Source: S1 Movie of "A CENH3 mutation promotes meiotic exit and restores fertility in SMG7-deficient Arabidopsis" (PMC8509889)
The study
The authors examine how Arabidopsis pollen mother cells finish meiosis and pass to pollen development, comparing wild type with smg7-6, a mutant of the SMG7 gene that makes little viable pollen. They use fluorescent tubulin to follow male meiosis live.

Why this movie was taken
It is the wild-type reference for the live imaging of meiosis; other movies show smg7-6. The plant carries pRPS5A::TagRFP:TUB4, a red fluorescent tubulin that labels microtubules, shown here in greyscale. Chromosomes are not labelled. A floral bud embedded in agarose was imaged by light sheet microscopy (10x objective, 561 nm laser), one image every 5 min according to the methods. Single panel; the cells of interest are the pollen mother cells. Scale bar 20 µm. The last frame is stamped 6h 15min; the first has no printed clock, so its time is unsure. Many file frames are repeats (about 99 distinct).

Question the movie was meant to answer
How are microtubules arranged in wild-type pollen mother cells during the first and second meiotic divisions, and how does this change over time?

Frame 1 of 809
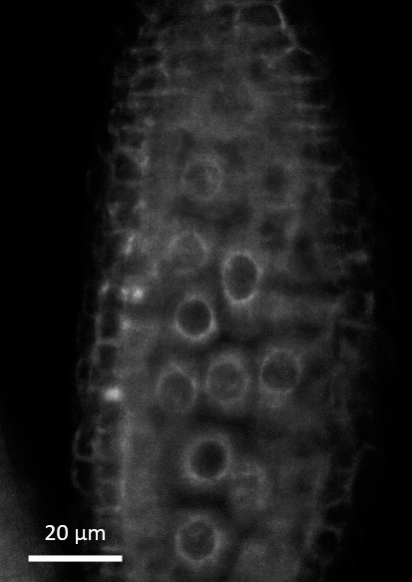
The pollen mother cells of this anther lobe are probably in late prophase I, with microtubules gathered around nuclei that are still intact. TagRFP-TUB4 forms rings about 8 µm across, the size of a nucleus rather than a whole cell, and several enclose a dark interior from which tubulin is excluded. The grainier rings are probably nuclei sectioned near their surface. No meiotic spindle is visible, so the nuclear envelopes have probably not broken down. The neighbouring cells look alike, as expected of meiocytes that progress nearly together.

Smaller, boxy somatic cells of the anther wall flank the meiocytes, and the hazy inner layer is probably tapetum, which nourishes them. A few compact bright tubulin patches in the wall may be mitotic arrays.

Plant meiocytes lack centrosomes, and in other work the nuclear surface helps nucleate their microtubules. Arabidopsis meiocytes normally build one spindle, separate homologues, postpone cytokinesis, then build two spindles to separate sister chromatids. Radial arrays from the four nuclei then position the walls that divide the cell into a tetrad. The movie will test the order and timing of these arrays, giving a wild-type standard for judging meiotic exit in smg7-6. Chromosomes are unlabelled, so stages must be inferred from tubulin.

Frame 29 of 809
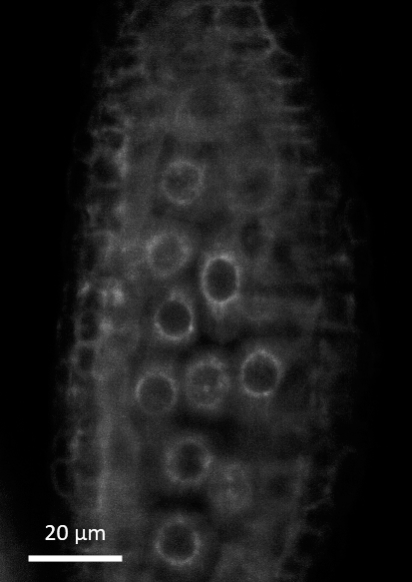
The meiocytes are still holding in late prophase I: over roughly 15 minutes (three or four time points) the perinuclear microtubule rings persist and no spindle forms. Tubulin remains excluded from most nuclei, so their envelopes are probably still intact. Several rings look crisper, and the lowest meiocyte's once grainy interior is now dark. Microtubules may be concentrating on the nuclear surface ahead of spindle assembly, but a small focal shift as the anther drifts could do the same.

One cell, the middle of the row of three, differs: tubulin fills its ring as grains with a small bright focus. This may be a grazing section of the nuclear surface, as it looked grainy before, or the start of envelope breakdown; a spindle appearing there first would favour the latter.

In the anther wall, the lower compact tubulin patch shrinks and then disappears while the upper one dims. This fits mitotic arrays disassembling in somatic cells, although these could also have left the focal plane.

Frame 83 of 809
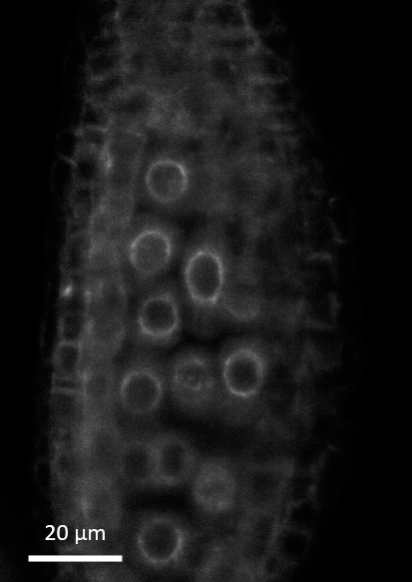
The meiocytes remain in late prophase I for roughly another half hour, with microtubules still wrapped around apparently intact nuclei and no spindle. The two uppermost meiocytes' rings gradually become smoother and more continuous, and the nearby oval nucleus loses some of its fuzzy surrounding tubulin. Microtubules may be tightening onto the nuclear envelope, which in other plant cells is a common step before spindle assembly, although slow drift toward the nuclear equator would look similar.

The middle cell of the row of three keeps its grainy tubulin and shifting foci without forming a spindle, so a grazing section of the nuclear surface now seems likelier than envelope breakdown.

Below it, one ring gives way within about a time point to two adjoining dark compartments with tubulin between them. That is too abrupt for a meiotic division without a spindle. The right-hand compartment stays where the ring was, so the slowly shifting plane is probably leaving that nucleus and reaching the one of a neighbouring meiocyte beside it. In the outer wall, a small bright tubulin focus intensifies; its identity is unclear.

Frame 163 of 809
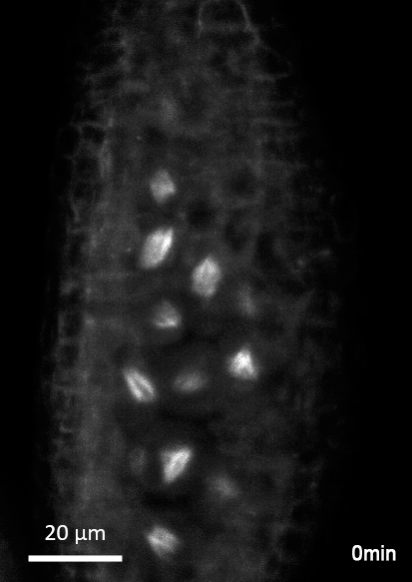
The meiocytes enter meiotic division nearly together, replacing perinuclear microtubules with compact first-division spindles. For roughly 40 minutes their rings persist, with tubulin thickening on one side of several nuclei. At the first 0 min time point three meiocytes, the middle cell of the row and two near the upper end of the group, already hold dense arrays, while most others keep thin, slightly angular rings with brighter corners. One time point later dense arrays occupy almost every meiocyte in view. Nuclear envelopes therefore probably break down over about 5–10 minutes across this group, letting tubulin reach the chromosomes and bundle into arrays about 6–9 µm long. The thickened sides and corners may be the start of a pre-spindle; in other live imaging, the perinuclear array of Arabidopsis meiocytes contracts into one just before envelope breakdown (PMC6559805). The focal plane jumps as the clock appears, so the first steps cannot be followed in every cell.

Many spindles taper, and their axes differ between neighbours, so each cell apparently orients its own division. They are probably at prometaphase or metaphase I, but unlabelled chromosomes prevent a firm distinction.

The middle cell leads its row by only one time point, so its long-lasting grainy tubulin was more probably a grazing section than an early breakdown.

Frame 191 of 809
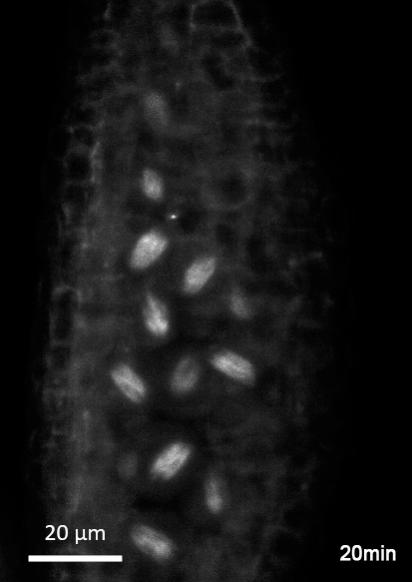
The meiocytes are turning their newly formed microtubule arrays into well-ordered bipolar spindles, which probably takes them from prometaphase to metaphase I. The change is clearest in the right-hand cell of the row of three: its compact, nearly triangular array becomes an elongated spindle about 11 µm long by the first 10-min stamp and then keeps that form. The meiocyte below the row and the lowest one change similarly. This suggests that several of the earlier tapered shapes were immature spindles. Without centrosomes to define poles, motors and crosslinkers probably sort and bundle the microtubules into two poles, as in other acentrosomal spindles, and the poles here stay fairly broad.

Not every cell settles at once. The meiocyte above the row looks irregular, then squarish, then elongated, and the middle cell's spindle axis turns, through spindle rotation or a changing optical section.

No spindle has yet split or lost microtubules at its middle, so anaphase I is not evident.

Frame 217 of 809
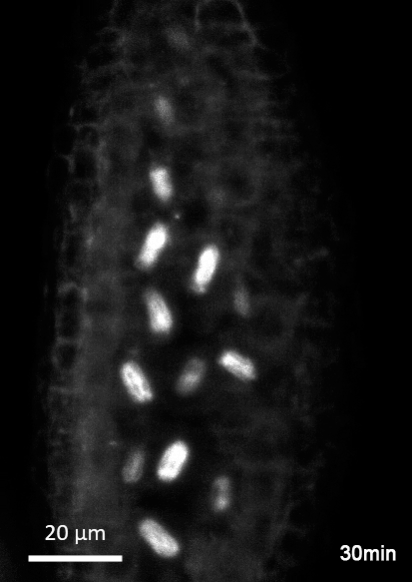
The meiocytes condense their first-division spindles into denser, narrower and mostly longer arrays, probably passing from metaphase I into early anaphase I. For about 10 minutes most spindles remain broad ovals and brighten gradually. At the last time point, nearly all well-focused spindles brighten sharply, and many become blunt-ended rods with straighter sides. The two large spindles above the row change most, lengthening from about 8–9 to 10–10.5 µm while narrowing from 5.5 to about 5 µm. The row's right-hand spindle instead shortens slightly, perhaps because it tilts out of the plane.

The anther wall does not brighten with them, which argues for more tubulin entering or packing into the spindles rather than a general rise in signal, although sharper focus may add to it. Crosslinking and sliding of parallel microtubules could draw the sides together and push the poles apart, as in anaphase spindle elongation.

The smaller meiocyte at the lower right shows two bright lobes with a dimmer middle. This could be early loss of midzone microtubules or a partial section. No other cell shows a clear split, and without labelled chromosomes anaphase I stays an inference.

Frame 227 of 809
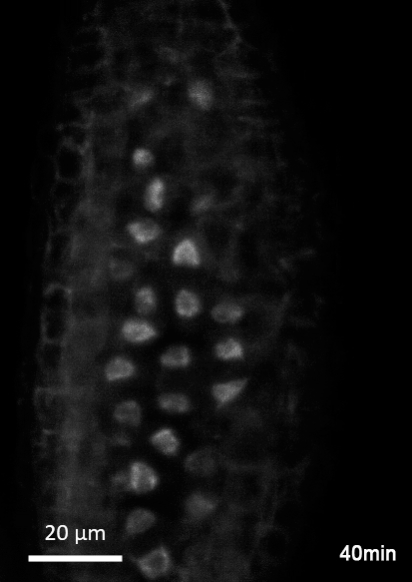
The meiocytes' state at this moment cannot be read here, because this picture is the same as the one stamped 1 h 30 min and is out of place. It shows two small tubulin arrays, 8–10 µm apart, in nearly every well-focused cell, many of them triangular or with darker interiors. These are second-division arrays, so they do not show that the first spindles have split or that tubulin has been cleared between first-division products.

The last genuine view is the 30-min set of narrowed, mostly lengthened spindles, which leaves the cells probably in early anaphase I. In the companion smg7-6 movie, similar first-division rods thicken directly into dense central masses within one or two time points, with no stage of paired arrays between. The homologues of these wild-type cells probably separate around now, but no image in this interval reports it.

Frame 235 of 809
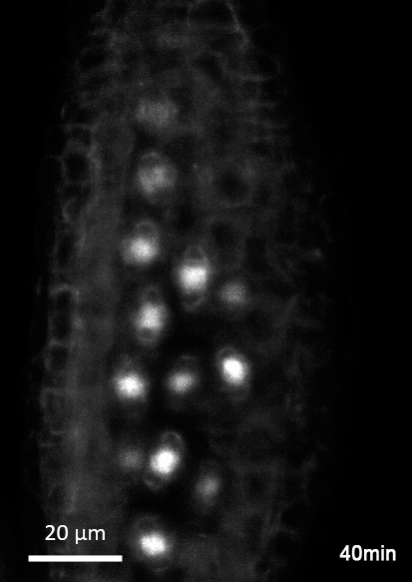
The meiocytes have replaced their first-division rods with one dense microtubule mass between two daughter nuclei, which fits late anaphase or telophase I passing into interkinesis. Compared with the rods of 10 minutes earlier, the large arrays have shortened from about 10 to 7–8 µm and widened from 5 to 6–7 µm, and each TagRFP-TUB4 mass lies near the centre of the former spindle. Where both ends can be seen, dim rings with dark interiors flank the mass, roughly 10–12 µm apart and so at or just beyond the former rod ends. They are probably daughter nuclei whose re-formed envelopes exclude tubulin, making this the first clear sign that the division has separated its products.

Microtubules near the chromosomes probably depolymerised while those of the midzone persisted or regrew, forming a phragmoplast-like array. In other work on Arabidopsis, the central microtubules broaden into such a structure after the first division (PMC6559805), and a band of organelles, rather than a wall, separates the two spindles of the second (PMC12589714). No wall is evident here. Nearly every well-focused cell shows the same arrangement, so synchrony remains high.

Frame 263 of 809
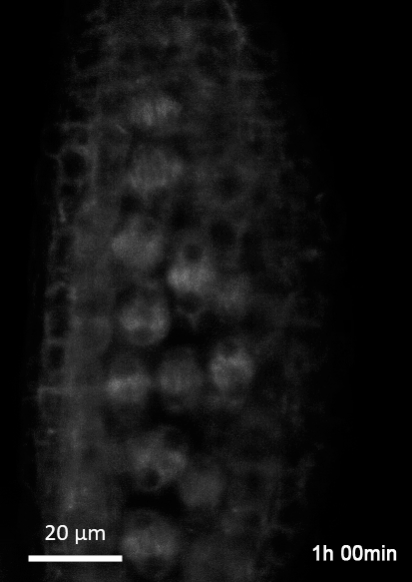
The meiocytes are spreading their dense interzonal microtubules outward into broad, phragmoplast-like arrays between the daughter nuclei, consistent with interkinesis. Most of the change comes between the 40- and 50-min stamps: compact masses about 7 µm across widen and dim, then reach roughly 10–12 µm by 1 h as the change slows. In the uppermost and lowest meiocytes, faint striations run across the band, probably microtubule bundles aligned between the nuclei.

The anther wall keeps its brightness, so TagRFP-TUB4 is probably redistributing within the meiocytes, through depolymerisation in the centre and growth at the edges, rather than bleaching. The meiocyte above the row supports this, its band becoming brighter at the sides than in the middle. Diffuse tubulin also fills more of the cytoplasm, leaving several daughter nuclei as dark, tubulin-free discs, which strengthens the case for re-formed envelopes.

A somatic phragmoplast expands similarly while building a cell plate, but no plate or wall is evident here, and no second-division spindles have formed.

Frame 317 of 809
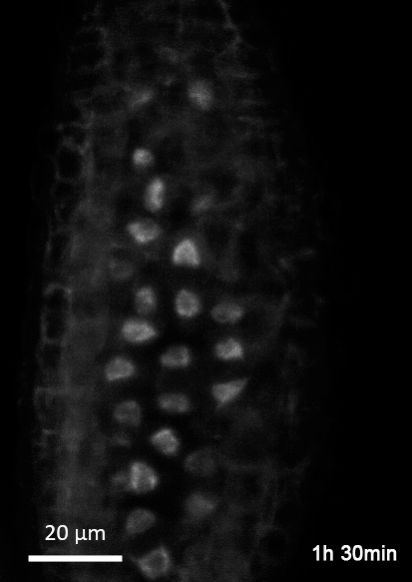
The meiocytes have left interkinesis and entered the second division, each well-focused cell now building two compact spindles in place of its interzonal array. Up to the 1 h 10 min stamp, the phragmoplast-like bands clear in the middle and brighten at the cell edges. By 1 h 20 min, TagRFP-TUB4 outlines the paired daughter nuclei as crisp rings, joined in several cells by bright side bundles. No wall is evident between them, consistent with postponed cytokinesis.

Within about one time point, most rings then collapse into dense arrays about 6–7 µm long, while the surrounding cytoplasm darkens. The daughter envelopes have probably broken down, letting microtubules reach the chromosomes and drawing tubulin into the spindles. Partners lie about 9–10 µm apart, near the former nuclei. Many arrays are still triangular or blunt, suggesting prometaphase II.

Meiocytes toward the upper end of the lobe switch about one time point earlier, so synchrony is close but not perfect. Interkinesis lasted roughly 45 minutes.

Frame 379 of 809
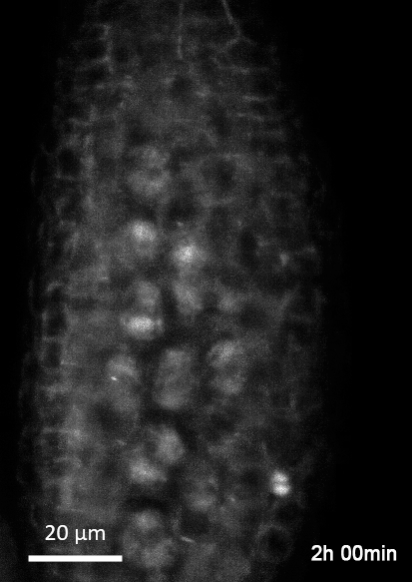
The meiocytes complete the second division's spindle stage and then turn those spindles into interzonal arrays almost together. Until the first 1 h 50 min time point they hold compact ovals, the earlier triangular arrays having settled into denser shapes, consistent with prometaphase II passing into metaphase II. About one time point later, many spindles narrow into straight rods, lengthening from about 6 to 7–8 µm. The first-division spindles narrowed in the same way just before their interzonal masses appeared, so this is probably anaphase II, though sister chromatids are unlabelled.

At the first 2 h time point the rods dim, and several shorten to a dense centre flanked by faint tubulin, clearest in the cell above the row. This resembles the first division's interzonal mass, so a brief phragmoplast-like stage probably follows anaphase II as well. One time point later TagRFP-TUB4 spreads as broad, soft-edged patches across each meiocyte, often still in two domains, probably as microtubules regrow through the cytoplasm between daughter chromatin sets. The walls brighten too, so a display change exaggerates this haze. Four daughter nuclei and dividing walls are not yet clear.

A somatic cell in the opposite wall gains a bright two-lobed array with a dim midline, probably a phragmoplast, or a small spindle.

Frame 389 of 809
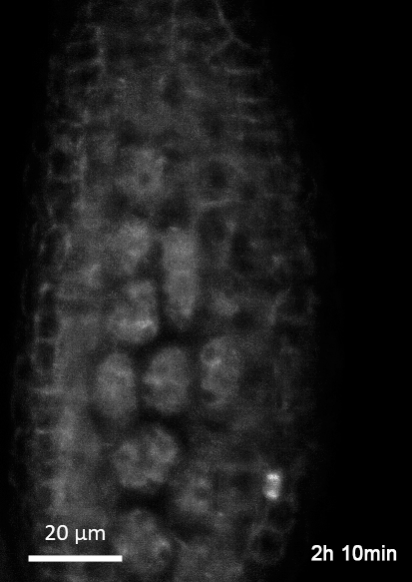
The meiocytes are filling their whole cytoplasm with microtubules as daughter nuclei probably re-form, which fits telophase II. The soft tubulin patches of 2 h merge, and within 10 minutes most well-focused cells stand out as continuous ovals with TagRFP-TUB4 reaching the cell edge. Small tubulin-free discs about 3 µm wide appear in the right-hand cell of the row of three and in the uppermost meiocyte, probably nuclei with new envelopes.

Short brighter bands cross the middle cell and the cell above the row, perhaps microtubules growing between nuclei. In other work, arrays radiating from four nuclei meet there and mark future wall positions. The meiocyte below the row becomes lobed, but the bodies remain connected and no wall is evident, so cytokinesis has apparently not begun.

The somatic cell's two bright lobes move from about 2.7 to 3.6 µm apart without widening. This suggests anaphase half-spindles, making the earlier phragmoplast reading less likely.

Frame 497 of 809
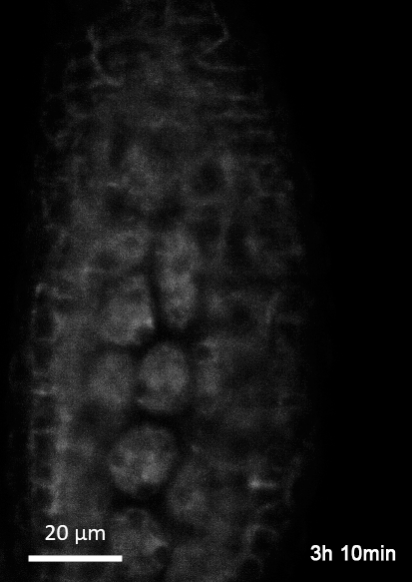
The meiocytes hold in a prolonged telophase II for the whole hour, unlike the rapid spindle changes before it, and probably keep an interconnected microtubule network around daughter nuclei in undivided cytoplasm. TagRFP-TUB4 still fills each cell, and small tubulin-free discs, probably nuclei, recur near the cell edges, notably at both ends of the row's right-hand cell. A bright tubulin patch persists beside one such disc in the meiocyte above the row. Such arrays may hold the nuclei apart while wall positions are set, but distinct radial arrays and all four nuclei are not resolved. The meiocyte below the row loses its strongly lobed outline by 2 h 20 min, so those lobes were not early furrows. No dividing walls appear; the right-hand cell's final fading probably reflects drift.

The somatic cell, by contrast, goes through cytokinesis. By 2 h 20 min a dense phragmoplast lies across its former spindle axis, supporting anaphase earlier. It spreads from about 5 to 7–8 µm within 10 minutes, clearing in the middle as its edges advance, then fades, probably as the cell plate reaches the side walls.

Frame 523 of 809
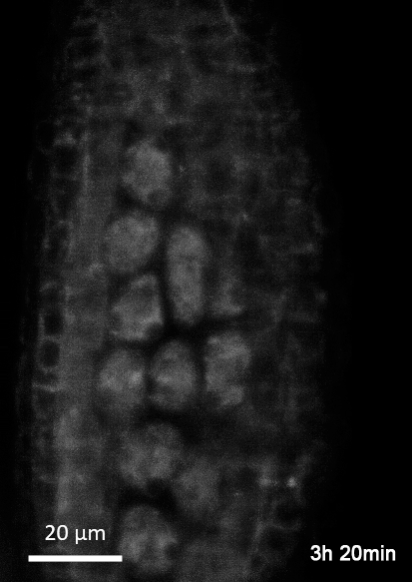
The meiocytes remain in telophase II, probably still one undivided cytoplasm each, with microtubules filling the space around the daughter nuclei. The anther shifts within one time point, bringing the row's right-hand cell and the uppermost meiocyte back into view, which confirms that the right-hand cell faded through drift.

In the new plane, tubulin is locally denser in the row: a patch 2–3 µm across stays at one side of the left-hand cell, and a short band becomes clearer in the middle cell. These could be microtubules bundling between nuclei, which would precede wall placement, but no radial array or set of four nuclei is resolved. Dark notches set off a lower lobe in the right-hand cell. They may be nuclei near the edge or an early infolding; the similar lobes seen earlier in another cell proved transient.

The dark gaps between meiocytes are probably callose, which encases meiocytes in other work. No such gap yet crosses a cell.

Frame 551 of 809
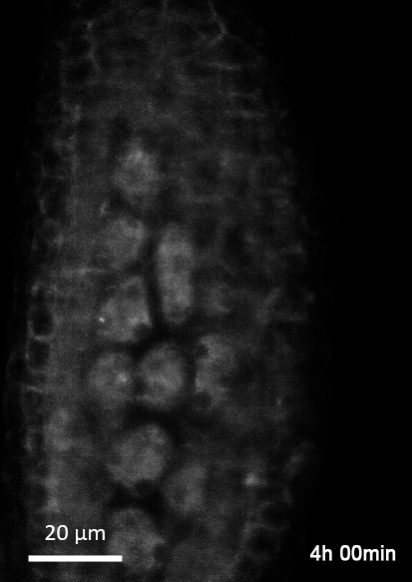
The meiocytes remain in telophase II, probably with their daughter nuclei held against the cell edge by microtubules in cytoplasm that is still undivided. The clock advances 40 minutes but skips from 3 h 30 min to 4 h between two consecutive images, so only about half of this stretch was shown. The right-hand cell of the row gives the best evidence: its notches resolve into two roundish, tubulin-free discs about 3 µm wide and 11 µm apart, each partly bordered by TagRFP-TUB4. Nuclei now seem likelier than infoldings there, although drift helped reveal them.

The elongated meiocyte shows fainter discs near its upper and lower ends, and the cell above the row keeps a dark corner flanked by dense tubulin. That corner merges with the surrounding gap, so an infolding remains possible there.

The left-hand cell retains its compact tubulin patch, whereas the middle cell's band sharpens and then blurs, so microtubules are not steadily building a wall array there. The cell above the row gains a tiny bright spot at its edge, of unknown identity. No wall crosses any meiocyte.

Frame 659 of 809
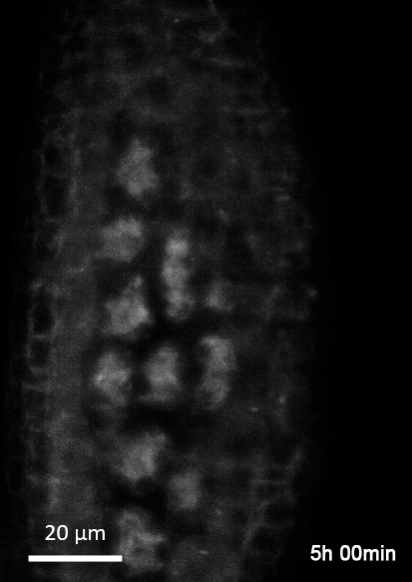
The meiocytes are probably nearing or beginning cytokinesis, since their rounded cytoplasm draws in to angular, indented outlines while the dark gaps around them widen. They change little until about 4 h 10 min and then narrow step by step: the middle cell of the row loses about a third of its tubulin-filled section by 5 h, its width falling from about 9–10 to 7 µm, and the elongated cell becomes beaded. The first 4 h 30 min image, in which nearly all cells look abruptly smaller and knotted, belongs to a stage after 5 h 10 min and is out of order, so it does not show a contraction that reverses.

Inward growth of callose could produce these indentations; in Arabidopsis, tetrad walls grow inward and contain mostly callose (PMC3084865). Nuclei also shape the outline. The right-hand cell and the cell above the row keep round, tubulin-free discs with faint outer rims at their edges through about 4 h 50 min, so nuclei there remain likelier than infoldings, while TagRFP-TUB4 withdraws from the rim into the space between them.

A dense short band crosses the middle cell from 4 h 30 min to 5 h, perhaps microtubules overlapping between nuclei. TagRFP-TUB4 still bridges the lobes, including the right-hand cell's two halves, so no complete wall is evident.

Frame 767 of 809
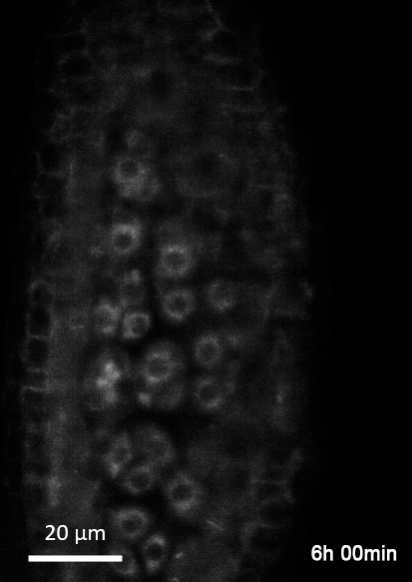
The meiocytes complete cytokinesis and divide into young microspores, each with microtubules gathered around its own nucleus. The indentations of the last note deepen rather than reverse, so they were probably the start of this process. The right-hand cell of the row is cut in two by about 5 h 20 min and the elongated cell by 5 h 30 min. Their halves then round up, and TagRFP-TUB4 forms rings around tubulin-free centres about 3 µm wide, probably nuclei.

Other meiocytes follow over about 30 minutes, so synchrony is looser than in the divisions. In the cell above the row, tubulin condenses into a bright knot by 5 h 50 min, then gives way to three separate bodies. Ingrowing callose walls probably squeeze the last shared cytoplasm before cutting it. The left-hand cell still has such a knot.

The cell below the row also shows three compartments; a fourth product probably lies out of plane, as in a tetrahedral tetrad. The anther wall stays largely in place, so drift alone is unlikely. No further spindle appears, consistent with meiotic exit.

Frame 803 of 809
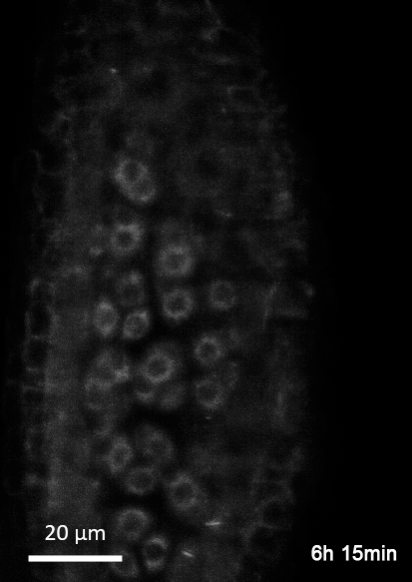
The last meiocytes are finishing cytokinesis, while the young microspores already formed keep their microtubules around single nuclei. In the row's left-hand cell, the bright tubulin knot spreads and fades over 15 minutes, leaving two or three dim compartments and a small bright remnant toward the middle cell. As with the knot in the cell above the row, its microtubules were probably squeezed together by the closing walls, then depolymerised or moved to the new cells. Complete separation is not yet clear here.

In the uppermost meiocyte, a dim companion body becomes a second distinct ring, and the middle cell's small bright patch relaxes into a fainter, ring-like body. Perinuclear arrays are probably organising there, though slight drift could help reveal them.

Elsewhere the rings persist around tubulin-free centres, and no new spindle forms. This supports wild-type meiotic exit after two spindle cycles, with over three hours between the second spindles' disassembly and cell separation. Pollen fate itself cannot be judged from tubulin.

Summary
Arabidopsis pollen mother cells reuse one tubulin pool for successive arrays, building spindles without centrosomes. Microtubules ringed apparently intact nuclei for roughly an hour and a half before the clock started. Envelopes then probably broke down within about 10 minutes across the group, and first-division spindles formed, becoming clearly bipolar by 20 min and mostly narrower and longer by 30 min. By 40 min one dense interzonal mass lay between two probable daughter nuclei; the separation itself was not shown. This phragmoplast-like array widened until about 1 h 10 min without leaving a visible wall. After brief perinuclear rings, paired second-division spindles appeared by 1 h 30 min, narrowed near 1 h 50 min, shortened briefly to dense centres at 2 h and then dispersed.

Tubulin then filled the apparently undivided cytoplasm for about three hours. The cells became indented by 5 h and were cut apart mainly between 5 h 20 min and 6 h, probably by ingrowing callose. By 6 h 15 min most young microspores had microtubules around single nuclei, though a few meiocytes were still finishing.

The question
The movie answers the question clearly for the main order and timing. Microtubules pass from perinuclear rings (frame 1) to one spindle per cell (frame 191), an interzonal array (frames 235–263), two spindles (frame 317), a cytoplasm-wide network (frames 389–551) and rings in separated cells (frames 767–803). No third round of spindles appears in the following four hours, consistent with normal meiotic exit. In the companion smg7-6 movie, spindle-like arrays return within about an hour of the second division.

The answer is partial for finer steps. Unlabelled chromosomes leave metaphase and anaphase inferred, and one drifting plane never resolves four radial arrays or most complete tetrads. The image stamped 40 min at frame 227 is a copy of the 1 h 30 min image, and the first 4 h 30 min image belongs after 5 h 10 min, so neither should be read in place. The clock also skips from 3 h 30 min to 4 h.

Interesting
1. The interkinesis array expands like a somatic phragmoplast, yet no wall follows. It may organise the organelle band known to separate the second-division spindles (PMC12589714), or plate assembly may be blocked. The expansion is clear; its function is a guess. Imaging organelle, vesicle and callose markers with tubulin would test this.

2. Cells wait over three hours by the clock between losing second-division spindles and separating, far longer than either spindle stage. Earlier live imaging timed the whole second division at about four hours (PMC6559805), so the wait is probably normal. Slow callose growth or a regulated delay could explain it; the cause is unknown. Live callose staining and a CDK activity sensor, compared with smg7-6, could separate these.

3. Spindle changes are synchronous within about one time point, but cytokinesis is spread over half an hour or more, sometimes with tubulin knots before separation. Cytoplasmic channels may coordinate the divisions, then close. I am moderately confident, since focus affects apparent timing. Volumetric imaging and photoactivatable tracer exchange between meiocytes could test this.

